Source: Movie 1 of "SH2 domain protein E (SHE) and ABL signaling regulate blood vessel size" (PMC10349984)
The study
The authors ask what the She protein, made in vascular endothelial cells, does in blood vessel development. They compare zebrafish embryos carrying the she ci26 mutation with their siblings.

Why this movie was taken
It is the wild-type sibling recording, to be compared with a matching movie of mutant embryos. It shows the tail region at 4 days post-fertilization, by confocal microscopy. The embryo comes from an incross of she ci26 heterozygous adults; siblings at this age may include heterozygotes. Green is kdrl:GFP, a vascular endothelial reporter. Red is gata1:dsRed, a standard marker of red blood cells (the paper does not explain it). Single panel, 240 frames, 512 by 256 pixels. Frame interval, total duration and scale are not given, and no clock or scale bar is printed.

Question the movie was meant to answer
What do the blood cells do in the tail vessels of a wild-type sibling at this stage, and does this change during the recording?

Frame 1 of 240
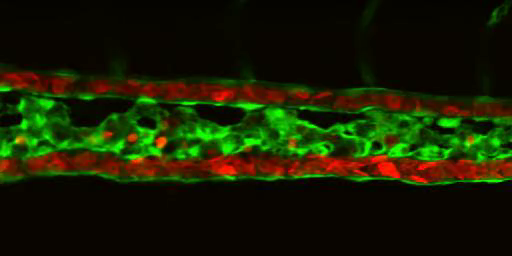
The tail circulation of this embryo is a simple loop: the caudal artery carries blood away from the heart, and the caudal vein below it returns blood toward the heart. Between them, kdrl:GFP endothelial cells form the honeycomb of the caudal vein plexus, which in zebrafish houses the caudal hematopoietic tissue, where blood stem and progenitor cells lodge and expand. Intersegmental vessels leave the trunk vessels dorsally and appear only faintly here, probably because they lie mostly out of the focal plane.

Both main vessels are open and lined by continuous-looking endothelium, and gata1:dsRed red cells fill their lumens along the whole field. The dark, avascular gaps beneath the artery hold no red cells, so there is no sign of bleeding. A few compact, bright gata1-positive cells sit within the plexus; these are probably erythroid progenitors in the niche or red cells held in its side channels.

The heartbeat normally drives red cells through the artery in pulses and more evenly through the vein. A single frame cannot show whether they are moving. The recording tests whether flow persists in a wild-type sibling, as the baseline for asking whether vessels lacking normal She can sustain it.

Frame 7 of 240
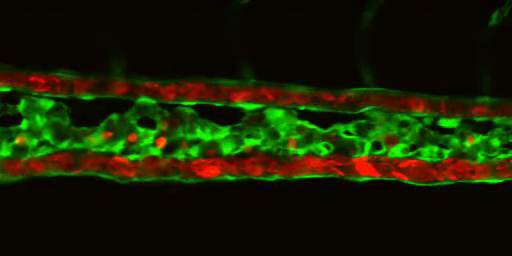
Blood is circulating through the tail loop. Red cells in the caudal artery move one way while those in the caudal vein move the other, so the tail tip lies to the right and the head to the left. One ring-shaped arterial cell advances tailward in every frame, and one bright venous cell moves headward over a similar distance. Each column keeps roughly the same order and spacing, as expected for densely packed cells carried by plasma flow.

Both streams slow slightly, the arterial column by nearly a fifth, with no stop or reversal. This could be the late, falling part of a heartbeat, but these few frames cover too little to show a pulse. Without a frame interval, I cannot give a speed.

The gata1:dsRed cells within the plexus stay put beside the moving blood. They are probably lodged in the niche or held in slow side channels. The endothelial walls keep their shape, and no red cells appear outside the vessels.

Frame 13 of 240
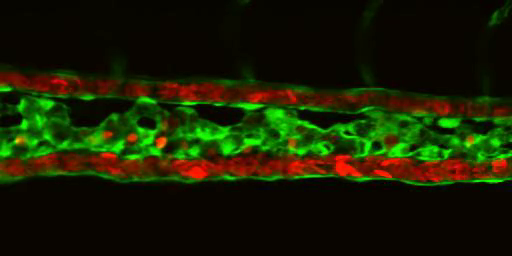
A pulse begins to reach the tail artery at the end of this interval. Red cells in the caudal artery first keep the short tailward steps of the previous frames; from about frame 10 their steps lengthen, and by frame 13 they are about 70 percent longer. Cells along the whole field speed up together, so a shared push, probably a heartbeat, is more likely than a change in any one cell. The caudal vein has not answered: its cells still move headward at their slow pace, and a bright red cell enters from the tail side, so the return flow continues.

Venous cells do not all travel at one speed. A bright cell against the ventral wall advances only about half as far as one spanning much of the lumen, so the gap between them narrows. This probably reflects wall drag, which slows plasma and cells beside the endothelium. The faster cell also changes outline as it moves, consistent with shear or turning of a flexible, flattened cell, though its passage through the optical section could look similar.

The gata1:dsRed cells in the plexus stay fixed, supporting lodging or exclusion from the main stream.

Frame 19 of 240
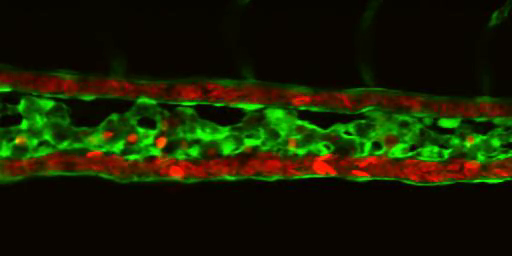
The arterial pulse rises to its crest: red cells in the caudal artery reach about three times their slow pace near frames 17 to 18. A slanted red cell and the cell behind it move tailward in nearly equal steps, the slanted cell covering about two to three cell lengths, while the large venous cell moves headward by less than half that distance. Because the two streams moved at similar rates before the push began, the gap reflects the phase of the pulse as well as the lower pressure and wider return path of the vein.

The vein now answers, later and less strongly. By frame 19 its column moves about half as fast again as at frame 13, most clearly in the cell following the large one and in a cell along the ventral wall, while the large cell itself barely changes pace. A lag of a few frames is what a pressure pulse damped along the vessel path would give.

A venous cell along the plexus-side wall lags other venous cells, supporting wall drag. The small cell beside the large one tilts, probably turned by shear. The plexus cells remain fixed, and no red cells leave the vessels.

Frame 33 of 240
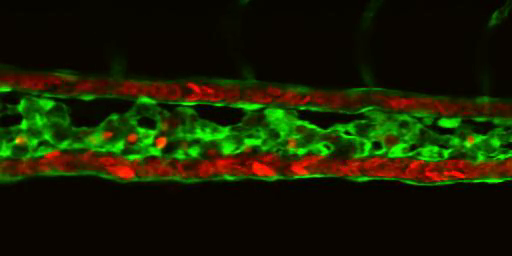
The arterial stream falls steadily from its crest, losing more than half its speed, while venous return holds up longer. At first a ring-shaped red cell in the caudal artery covers nearly twice the distance of the large venous cell. Its steps then shorten, and a slanted pair upstream moves by matching steps, so the slowing is shared rather than peculiar to one cell. By the end, that pair barely outpaces the venous cell. Venous cells are fastest soon after the arterial crest, stay near that pace to about frame 29, and then begin to slow too. A rise followed by this fall fits a heartbeat that is damped on its way to the vein, but one pulse does not establish a rhythm.

In the vein, two neighbouring cells close up into a V pointing headward. Their trailing arms near the walls fit faster flow in mid-lumen, and the cell beside the plexus again lags. Plexus cells stay lodged, and flow does not stop.

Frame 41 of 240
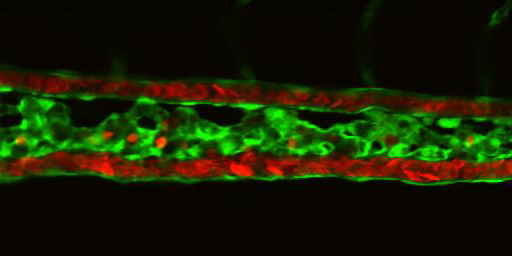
The arterial stream keeps slowing toward the low point of its cycle, losing about another quarter of its speed without stopping. The slanted red cell in the caudal artery moves tailward in steadily shorter steps, and the large venous cell covers about the same distance headward. Continued forward flow could be diastolic run-off, since the elastic bulbus arteriosus of teleosts stores ejected blood and smooths the pressure wave by recoil (PMC4735684). A lasting drop in heart output is another possibility; only a rebound in arterial speed would favour the heartbeat reading.

The caudal vein now slows by about the same proportion, so the return stream also feels the fall in drive. The cell on the plexus side again falls behind the large cell and becomes more upright, as expected when faster mid-lumen plasma and wall drag shear a flexible cell. In the artery, the slanted cell's downstream partner dims while keeping pace, so it is probably turning or drifting out of the optical section. Cells lodged in the plexus stay in place, and the endothelial walls still contain the blood.

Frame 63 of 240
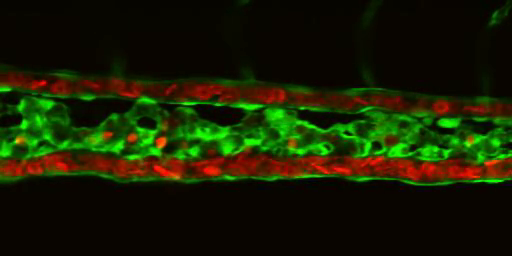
The arterial stream rebounds, which favours the heartbeat reading and argues against a lasting fall in heart output. Red cells in the caudal artery are at their slowest near frames 41 to 43, then lengthen their steps to more than three times that pace by about frame 50. They slow again from there, losing more than half the crest speed by frame 63. Cells along the artery change speed together, so the drive is probably a systolic push followed by run-off. This crest comes about 33 frames after the previous one, near frame 17; two crests suggest a cycle but do not yet prove a regular one.

The caudal vein responds too. Its column speeds up by about three-quarters and is fastest near frame 56, some six frames after the artery, then begins to slow. Venous return therefore carries a weaker, later pulse, as expected if compliant vessels and the tail's vascular connections damp the pressure wave. The lodged plexus cells are not displaced by the surge, and the blood stays within the endothelium.

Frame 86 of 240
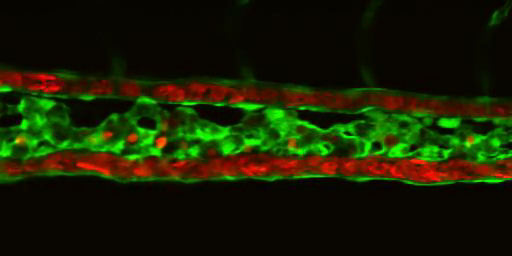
The heart delivers another arterial surge, making the repeated heartbeat cycle much more convincing. A red cell along the ventral arterial wall moves tailward by gradually shrinking steps until about frame 74, then accelerates, and the arterial column more than triples its pace to a crest near frames 82 to 83. By frame 86 it is already slowing. A cell farther tailward accelerates over the same frames, and newly arriving upstream cells make similarly long moves, so the whole column responds to a shared drive. Flow never stops or reverses during the slow phase, consistent with elastic recoil of the bulbus arteriosus and arterial wall sustaining run-off between beats.

Red cells in the caudal vein slow by about a third as the artery slows, reaching their lowest pace near frame 76, about two frames after the artery. They then nearly double their headward pace by frame 86, just as arterial flow passes its crest: a damped, delayed pulse. Cells lodged in the plexus stay in place through the surge. The endothelium still contains the blood, with both main channels perfused.

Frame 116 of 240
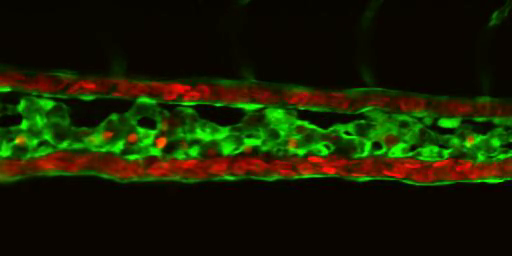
The heart completes another cycle of arterial flow, and the rhythm is now regular enough to treat as the heartbeat. Past its last crest, the caudal artery slows smoothly to its low point near frame 107, at little more than a quarter of crest speed, without a stop or reversal. The next push follows: a cluster upstream and another farther tailward both lengthen their steps, and the column more than triples its pace to a new crest at frame 116. Arterial surges now recur about every 33 frames; without a frame interval this cannot be turned into a heart rate.

The caudal vein follows with a smaller swing. Its column loses almost half its pace by about frame 109, then recovers most of it by frame 116. An elongated red cell beside the plexus shows how gentle this is: it moves headward in nearly even steps, dips slightly, and lengthens its step only in the last frames, after the arterial rise has begun. Its long axis lies along the wall, probably because shear aligns it with flow.

Lodged plexus cells remain fixed, and both channels stay filled and intact.

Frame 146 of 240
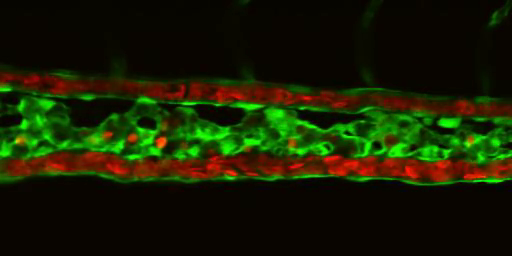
The arterial surge passes its peak at the start of this interval and decays into run-off, again without a stop or reversal. A bright red cell in the caudal artery first takes long tailward steps, which shrink to less than a third by frame 141. Cells farther tailward slow together with it. In the last few frames the next beat arrives, on the 33-frame schedule: cells along the artery lengthen their steps together and move more than twice as fast at frame 146 as at the low point.

The caudal vein reaches its crest about three frames after the artery. Headward steps are longest around frames 118 to 123, when the artery is already slowing, then shorten by more than two-fifths, reaching their lowest near frame 142. The vein has barely begun to answer the new beat by frame 146. It thus carries the pulse in weakened, delayed form, probably because compliant vessel walls and branching paths absorb it.

A ventral-wall cell lags mid-lumen neighbours, and many venous cells lie stretched along the stream, both consistent with wall shear. The lodged plexus cells remain fixed.

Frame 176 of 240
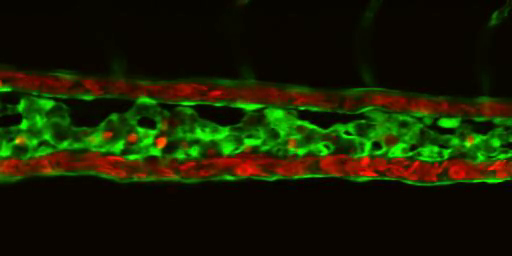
The beat under way at frame 146 crests near frame 150, so the heart has kept its roughly 33-frame rhythm for another cycle. This crest is about a tenth lower than the previous ones, a small beat-to-beat difference. Red cells in the caudal artery then slow to about a third of crest speed by frame 173, in cells at both ends of the field. Run-off again holds blood moving without a stop, and in the last two frames arterial steps begin to lengthen, the start of the next surge.

Venous return crests about four frames after the artery and then loses nearly half its pace by frame 176. A bright ventral cell slows with the rest. Several venous cells now appear as broad discs with plasma gaps between groups; probably they have turned face-on as they tumble.

One cell breaks from this pattern. From about frame 164, a small, compact gata1:dsRed cell stands out on the plexus-side venous wall and creeps headward at about one-sixth of the pace of the stream passing it. Wall drag or weak adhesion to the endothelium could hold it back.

The lodged plexus cells remain fixed, and the endothelium still contains the blood.

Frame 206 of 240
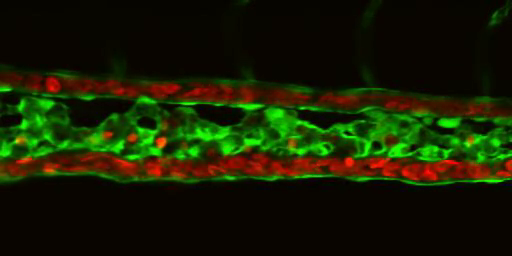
The heart sends another surge through the caudal artery, on time, and run-off again keeps blood moving without a stop. Arterial cells move fastest around frames 182 to 183, and their steps shrink to about a quarter of that by frame 206. A round cell farther upstream slows with the slanted cells ahead of it.

The caudal vein again follows late and more weakly. Its headward steps nearly double, are longest around frames 184 to 189 as the artery slows, then fall by about two-fifths, until its cells move no slower than the arterial cells.

The compact gata1:dsRed cell on the plexus-side venous wall still creeps headward at about one-sixth of the stream's pace. It speeds up a little as the venous pulse passes, then nearly halts again. Red cells along the same wall typically lose only about a fifth of the mid-lumen speed, so wall drag alone is a poor explanation. Weak, repeatedly broken adhesion to the endothelium, perhaps rolling, fits better, though no adhesion molecule is reported here. It could be a cell newly released from the niche, but no exit is seen. Other plexus cells stay lodged, and the endothelium contains the blood.

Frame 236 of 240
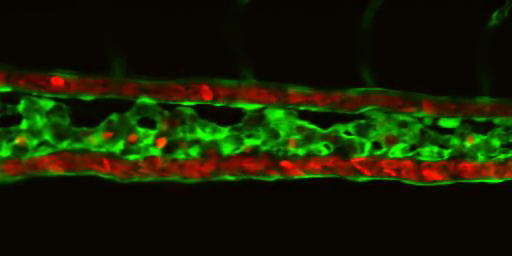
The heart delivers another surge on its roughly 33-frame rhythm. The round red cell in the caudal artery about triples its tailward step, with the crest near frame 215, and cells farther tailward lengthen theirs too. Arterial steps then shrink to about a third by frame 236, and a bright cell entering upstream matches this run-off without stopping. In the caudal vein, headward steps nearly double, are longest near frames 217 to 221, and then shorten, so the venous pulse is again late and weak.

The compact cell on the plexus-side wall comes free. It more than doubles its pace as the pulse arrives, checks again near frames 224 to 228 while narrowing in outline and falling behind its neighbours, then moves into the lumen and travels at nearly the speed of the stream by frames 230 to 236. A slow creep, a brief hold and then release fit weak adhesion giving way under rising shear, although snagging on an uneven wall or escape from a slow side pocket could look similar.

Plexus cells stay lodged, and the endothelium contains the blood. In this sibling, circulation has cycled without stalling, giving a baseline for the mutants.

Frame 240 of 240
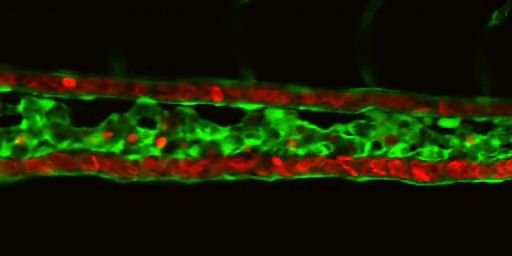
The heart is still in its run-off phase as the recording ends, so the blood keeps moving at the slow end of the cycle. The two bright red cells in the caudal artery move tailward by short, even steps and hold their spacing, with no stop, reversal or new surge. The next surge is due at about this point on the roughly 33-frame rhythm, so its absence is no sign of failure.

Red cells in the caudal vein move headward just as evenly, now about as fast as those arterial cells. The compact cell that left the plexus-side wall now keeps pace with them. The cells lodged in the plexus stay in place, and the endothelium still contains the blood.

For this sibling, then, blood cells circulate continuously through the main tail vessels; flow speed rises and falls with the heartbeat, without lasting change. Mutants should be compared at matching phases of the beat. One possibly heterozygous animal in one optical section cannot show what She does or how long flow lasts.

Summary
The heart drives red cells tailward through the caudal artery, and the caudal vein returns them headward. Between these channels, kdrl:GFP endothelium forms the plexus that houses the caudal hematopoietic tissue. Opposite movement in the two vessels was clear by frame 7.

Arterial cells sped up and slowed together through seven surges, with crests near frames 17, 50, 83, 116, 150, 183 and 215. Each crest was about three and a half times faster than the slow phase. This rhythm of 33 frames is most simply explained by the heartbeat, although the heart is not in view. Blood never stopped or reversed between surges, probably because elastic recoil of the outflow tract and artery sustains run-off; the teleost bulbus arteriosus is known to smooth the pressure wave in this way (PMC4735684). The recording ended in the slow phase (frames 236–240).

The vein carried a weaker, later pulse in every cycle: its speed changed less than twofold, and its crest came roughly two to six frames after the arterial one. Several gata1:dsRed cells stayed lodged in the plexus from frame 1 to 240. One compact cell crept along the plexus-side venous wall from about frame 164 and came free into the stream near frame 230. The vessel walls kept their shape, and no red cells escaped.

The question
In this wild-type sibling, red cells circulate continuously through the caudal artery and vein. Their speed cycles, but flow shows no stall, reversal or leakage, and arterial speed averaged over each beat stays within about 3 percent across the seven complete cycles, so there is no lasting decline. Frames 1–19 establish circulation and the first surge, frames 41–216 show the repeats, and frames 236–240 show flow persisting at the end. In the companion mutant recording, red cells move per frame at about a fifth of this pace in the artery and a tenth in the vein; without frame intervals, this comparison of two embryos is only indicative.

The movie answers clearly for the two main vessels in this optical section. It answers only partly for the tail as a whole, because the intersegmental vessels are out of focus and no moving red cells are seen in the plexus channels. If each cycle is one beat, at about 160 beats per minute as reported for 2-day wild-type embryos (PMC10721208), the recording spans only two to three seconds. Slower or intermittent changes would be missed. One animal of uncertain genotype cannot show what She does.

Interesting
1. The venous pulse lags the arterial one by about four frames, an eighth of a cycle, and is damped (for example, crests at 50 and 56, or 116 and 119). A blood-flow model of the 2-day zebrafish tail also uses weaker pulsatility in the vein (PMC10721208). Vessel compliance and branching paths could absorb the pressure wave. I am confident of the lag but unsure of its cause. Timed high-speed imaging of heart, artery and vein, with mutants compared at matched phases, would test it.

2. Plexus gata1:dsRed cells stay fixed through every surge (frames 1–240), beside fast venous flow. They could be erythroid progenitors in the niche or red cells trapped in poorly perfused side channels. Some also carry signal in the GFP channel, from endothelium above or below them, bleed-through or autofluorescence. The immobility is certain; their identity is not. A progenitor reporter, an injected plasma tracer and longer volumetric imaging would separate these.

3. A compact cell crept along the plexus-side venous wall at about a sixth of the stream's pace (frames 164–206), sped up with the next pulse, checked briefly near frames 224–228, and then joined the stream. Cells along that wall usually lose only about a fifth of mid-lumen speed, so wall drag alone explains this poorly. Weak adhesion that gives way under shear is my leading guess; snagging on the wall or escape from a side pocket remain possible. A fainter slow signal deeper in the vein, seen from about frame 40, may be the same cell before it came into focus. I am confident of the motion but not of the cause, with one cell. Three-dimensional tracking of many wall-side cells, with and without adhesion blockade, would test it.

